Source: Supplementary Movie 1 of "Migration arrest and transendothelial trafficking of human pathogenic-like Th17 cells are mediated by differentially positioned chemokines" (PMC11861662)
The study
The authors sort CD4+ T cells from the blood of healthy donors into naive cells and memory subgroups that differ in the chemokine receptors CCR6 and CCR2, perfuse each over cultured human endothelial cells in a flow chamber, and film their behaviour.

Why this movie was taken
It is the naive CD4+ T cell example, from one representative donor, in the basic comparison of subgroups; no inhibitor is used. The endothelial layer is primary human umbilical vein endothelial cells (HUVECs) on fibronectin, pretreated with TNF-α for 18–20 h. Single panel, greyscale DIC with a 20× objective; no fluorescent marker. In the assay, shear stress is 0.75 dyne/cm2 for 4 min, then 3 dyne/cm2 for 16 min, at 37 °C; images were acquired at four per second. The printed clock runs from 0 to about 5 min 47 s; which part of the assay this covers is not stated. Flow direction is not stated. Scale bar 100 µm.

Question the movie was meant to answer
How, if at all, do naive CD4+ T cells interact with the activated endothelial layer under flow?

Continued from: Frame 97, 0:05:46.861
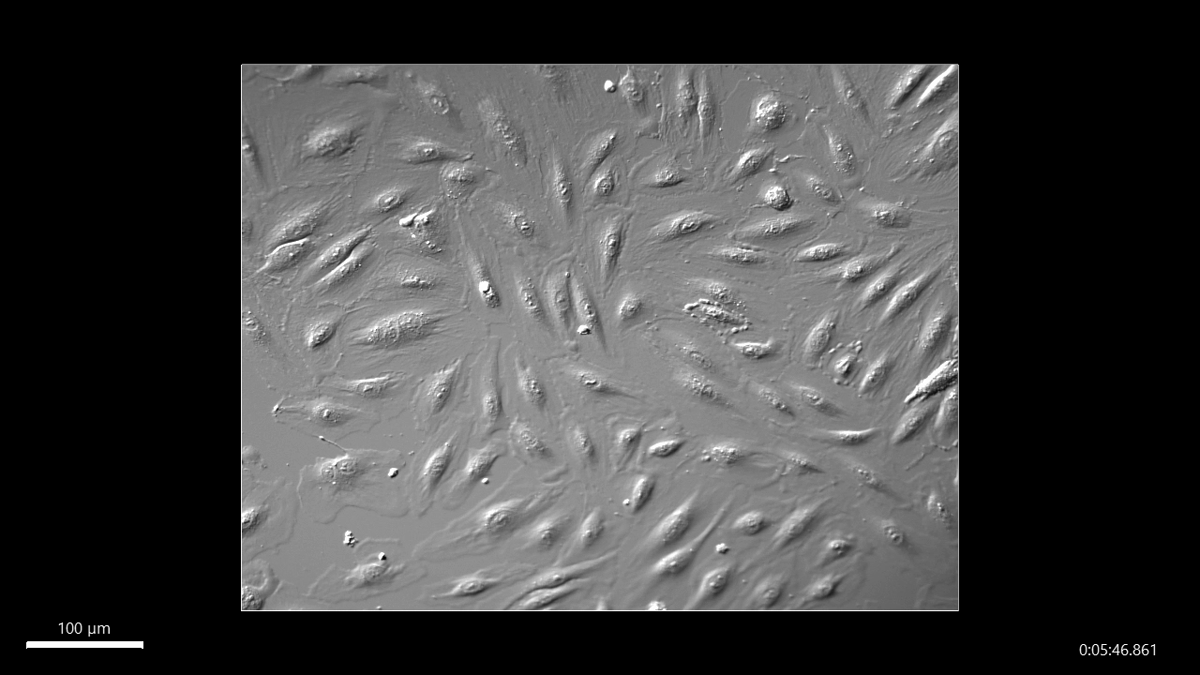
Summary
TNF-α-treated HUVECs normally offer adhesion molecules and chemokine to passing T cells, which must tether, activate integrins, arrest, polarize and then cross. Naive cells mostly failed at the first steps. From about 0:57 they passed over the layer, and from about 1:25 to 3:58 compact cells reached the surface in growing numbers, up to nearly twenty at once, but almost all had left their positions by the next sample. At about 4:02 compact cells gave way to streaks 60–100 µm long, fitting the shear step; by 4:07 few remained, and from about 5:28 faint, longer streaks showed cells passing higher in the stream.

Two lymphocytes arrested and stayed: one on a tapered HUVEC from 1:25, one beside a granular HUVEC from 1:50. Both were round at first. The second began to spread by 2:29 and moved onto the HUVEC's margin. The first began to elongate around 2:34, doubled its area by 3:28, then shifted about 6 µm by 3:58. Both withstood the stronger flow to 5:46. Other steady bright bodies were present at 0:00 and are not captures.

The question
Naive CD4+ T cells contact the activated endothelium often but rarely adhere: two lymphocytes in the field persist. The movie answers clearly that stable capture is inefficient, as shown by turnover of compact cells at 2:29 and 3:23, streaks at 4:02 and the absence of new attached cells at 5:46. Companion movies of memory cells show that this is not simply a non-adhesive layer: at about 4 min, roughly 15 CCR6−CCR2− and 25 CCR6+(high)CCR2+ cells held their places in similar fields. In a similar assay from other work, naive CD8+ T cells also failed to adhere, and naive cells bound little selectin [PMC5869018]. The movie answers only partly how the mobile cells interact. Sampling about 5 s apart cannot separate rolling or brief tethers from near-wall drift. The persistent cells' shape changes and movement show that the few that arrest can spread and probably crawl, but DIC does not establish crossing. Nor does it show which receptors limit capture.

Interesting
1. The two arrested cells respond late: each stays round for roughly 40–70 s, then spreads, and the first moves at close to 9 µm/min before it stops and compacts under stronger flow with a dark centre. It could be polarizing, crawling and starting to cross; pushing by flow or death could look similar. Confidence is high for the shape change, moderate for crawling, low for crossing. They may be rare responsive naive cells or contaminating memory cells. Full-rate tracking, a viability dye, CD45RA/CCR7 staining and confocal imaging with labelled junctions would test this.

2. The second arrest lies beside a granular, possibly stressed HUVEC, and the bright material there is mostly this T cell, which lands at 1:50 and then elongates. A damaged endothelial cell may form a sticky site, or the position may be chance, since the other arrest is on an ordinary-looking HUVEC. Confidence is low. Annexin V and VCAM-1 staining across many arrests would distinguish these.

3. Some HUVEC margins remodel: one tapered tip beside a smooth, possibly bare area retracts about 8 µm, most of it before 2:30. It moves away from any T cell contact, so it could reflect cytokine-weakened junctions or ordinary motility. Confidence is moderate for the movement. VE-cadherin imaging with and without TNF-α and flow would test it.

